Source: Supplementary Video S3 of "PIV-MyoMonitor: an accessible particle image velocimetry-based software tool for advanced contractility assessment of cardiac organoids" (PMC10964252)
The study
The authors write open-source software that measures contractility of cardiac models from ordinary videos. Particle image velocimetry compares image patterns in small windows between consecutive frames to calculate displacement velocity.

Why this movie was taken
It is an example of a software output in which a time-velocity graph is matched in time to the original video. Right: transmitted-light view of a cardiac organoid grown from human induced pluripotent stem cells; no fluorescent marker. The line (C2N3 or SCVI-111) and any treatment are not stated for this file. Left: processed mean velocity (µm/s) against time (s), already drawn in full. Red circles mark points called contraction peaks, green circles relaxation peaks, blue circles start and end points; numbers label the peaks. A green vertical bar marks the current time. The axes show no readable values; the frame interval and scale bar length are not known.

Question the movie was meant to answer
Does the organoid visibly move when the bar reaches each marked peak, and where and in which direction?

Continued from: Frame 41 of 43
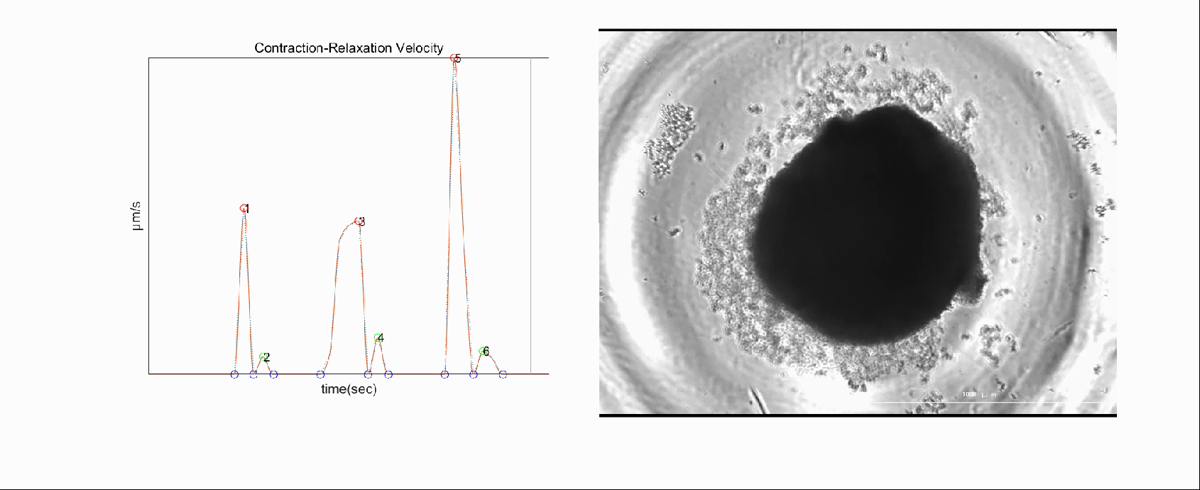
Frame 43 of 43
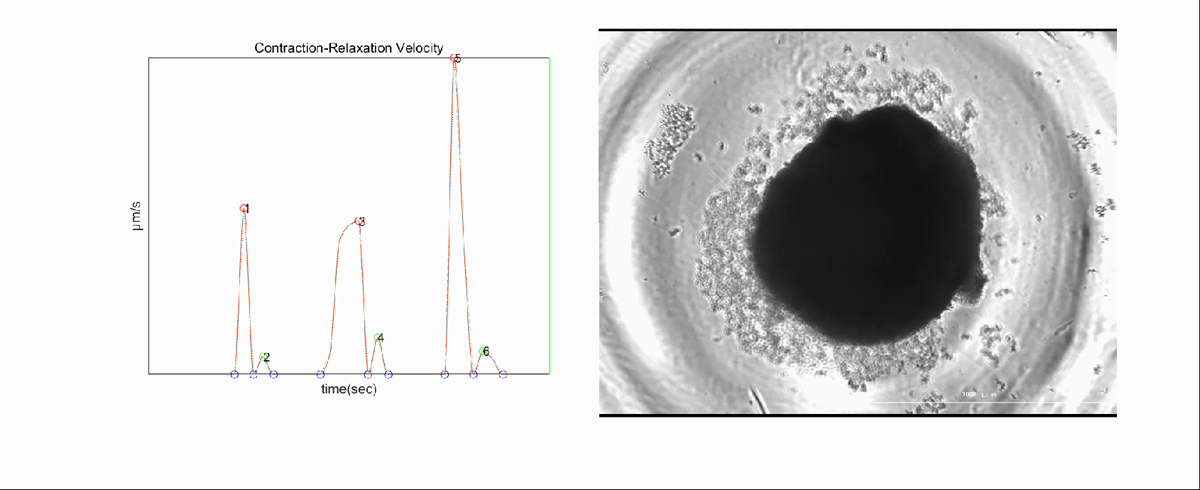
The organoid stays at rest to the end of the recording. Its crest, flanks, lower rim and side bud keep their outline apart from creep of a few tenths of a percent of the radius, and the loose cells around it stay put, while the time bar crosses flat baseline. This fits continued diastole: the cardiomyocytes are probably relaxed, and no new beat has begun nine steps after the last contraction, short of the 12-step interval.

Overall, all three marked beats have visible movement in the same direction: crest and the flank beyond the notch go out as the lower rim pulls in, then both reverse. The first has the smallest recorded excursion, and the relaxation peaks mark only the last of the return to rest. Local shortening that tilts or shifts the mass remains the likeliest cause, but the opaque core hides where the cells pull. Because shortening and the main recoil both belong to the stretches labelled contraction, or fall just before them, the small relaxation peaks should not be read as weak or slow relaxation.

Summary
The organoid is an opaque ball of stem-cell-derived tissue in which cardiomyocytes probably shorten together, shift and deform the loosely held mass, and then let it spring back. Calcium cycling and electrical coupling are known from other cardiac tissue; neither is visible here. Times are frame numbers, since the real interval is unknown.

From frame 1 to 2 the organoid shifts toward its resting position and settles by frame 8, probably the tail of an unseen beat. Three beats follow, with outward steps at frames 10, 22 and 34. Each time the crest of the upper lobe and the flank beyond the notch move out and the lower rim retreats. The crest moves by about 1%, 3% and 2.5% of the radius. The first beat has largely recoiled by frame 12 and is near rest at 14. The second recoils at frame 24, overshoots, and eases back at frame 26. The third recoils at frame 35 and completes its return at frame 37. Rest then continues to frame 43. Loose cells hardly move, so the tissue moved and not the whole view. Repetition and reversal favour real beats, although the contracting cells cannot be located.

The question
Largely answered: the organoid moves in all three marked beats, but in the step after a peak rather than at it. The trace follows the companion velocity map (Video2), in which each reading describes the coming step.

Peak 1: the crest steps out at frame 10, where the trace reads zero; the peak at frame 11 precedes recoil. Peak 3: the outward shift at frame 22 belongs to the shoulder, and the peak at frame 23 precedes recoil at frame 24. Peak 5 (frame 33) precedes the outward shift at frame 34. Two of three "contraction" peaks therefore mark recoil. Relaxation peaks 2, 4 and 6 mark only small final returns toward rest (frames 14, 26 and 37).

Peak height is not a measure of beat strength here. Peak 5 is tallest although the rim moves less than in beat 2, because the map places most of the speed in the dark core, where there is no texture to follow. The broad top of peak 3 comes partly from a step in which no edge moved. Many images also appear to be repeats of the one before, so holds and durations are not measured. For comparison, another contraction-analysis tool advises more than 70 frames per second to capture the upstroke (PMC5805275).

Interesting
1. The organoid bulges at the crest while its lower rim retreats, and its projected area falls by less than 1%. Local shortening may tilt or roll the mass, or contractile tissue may occupy only one region. The repeated direction is fairly certain, the cause is not. Calcium imaging with troponin staining of sections, or light-sheet imaging, could test this.

2. Beats start 12 steps apart both times, and the opening frame fits a further beat just before. The excursions differ, but sparse images may have missed full contraction in the first beat, so partial recruitment or conduction block is not shown. Longer, faster recordings with voltage dye and pacing would separate the two.

3. The recoil passes the resting position in the second beat, and the first frame has nearly the same shape. The sideways bulge at frames 12 and 35 suggests that the ball swings around a loop instead of retracing its path. Elastic recoil of a loosely anchored, viscoelastic mass could do this; late activation of a second group of cells could too. Faster imaging, and gentle indentation with and without a myosin inhibitor, could separate passive from active movement.

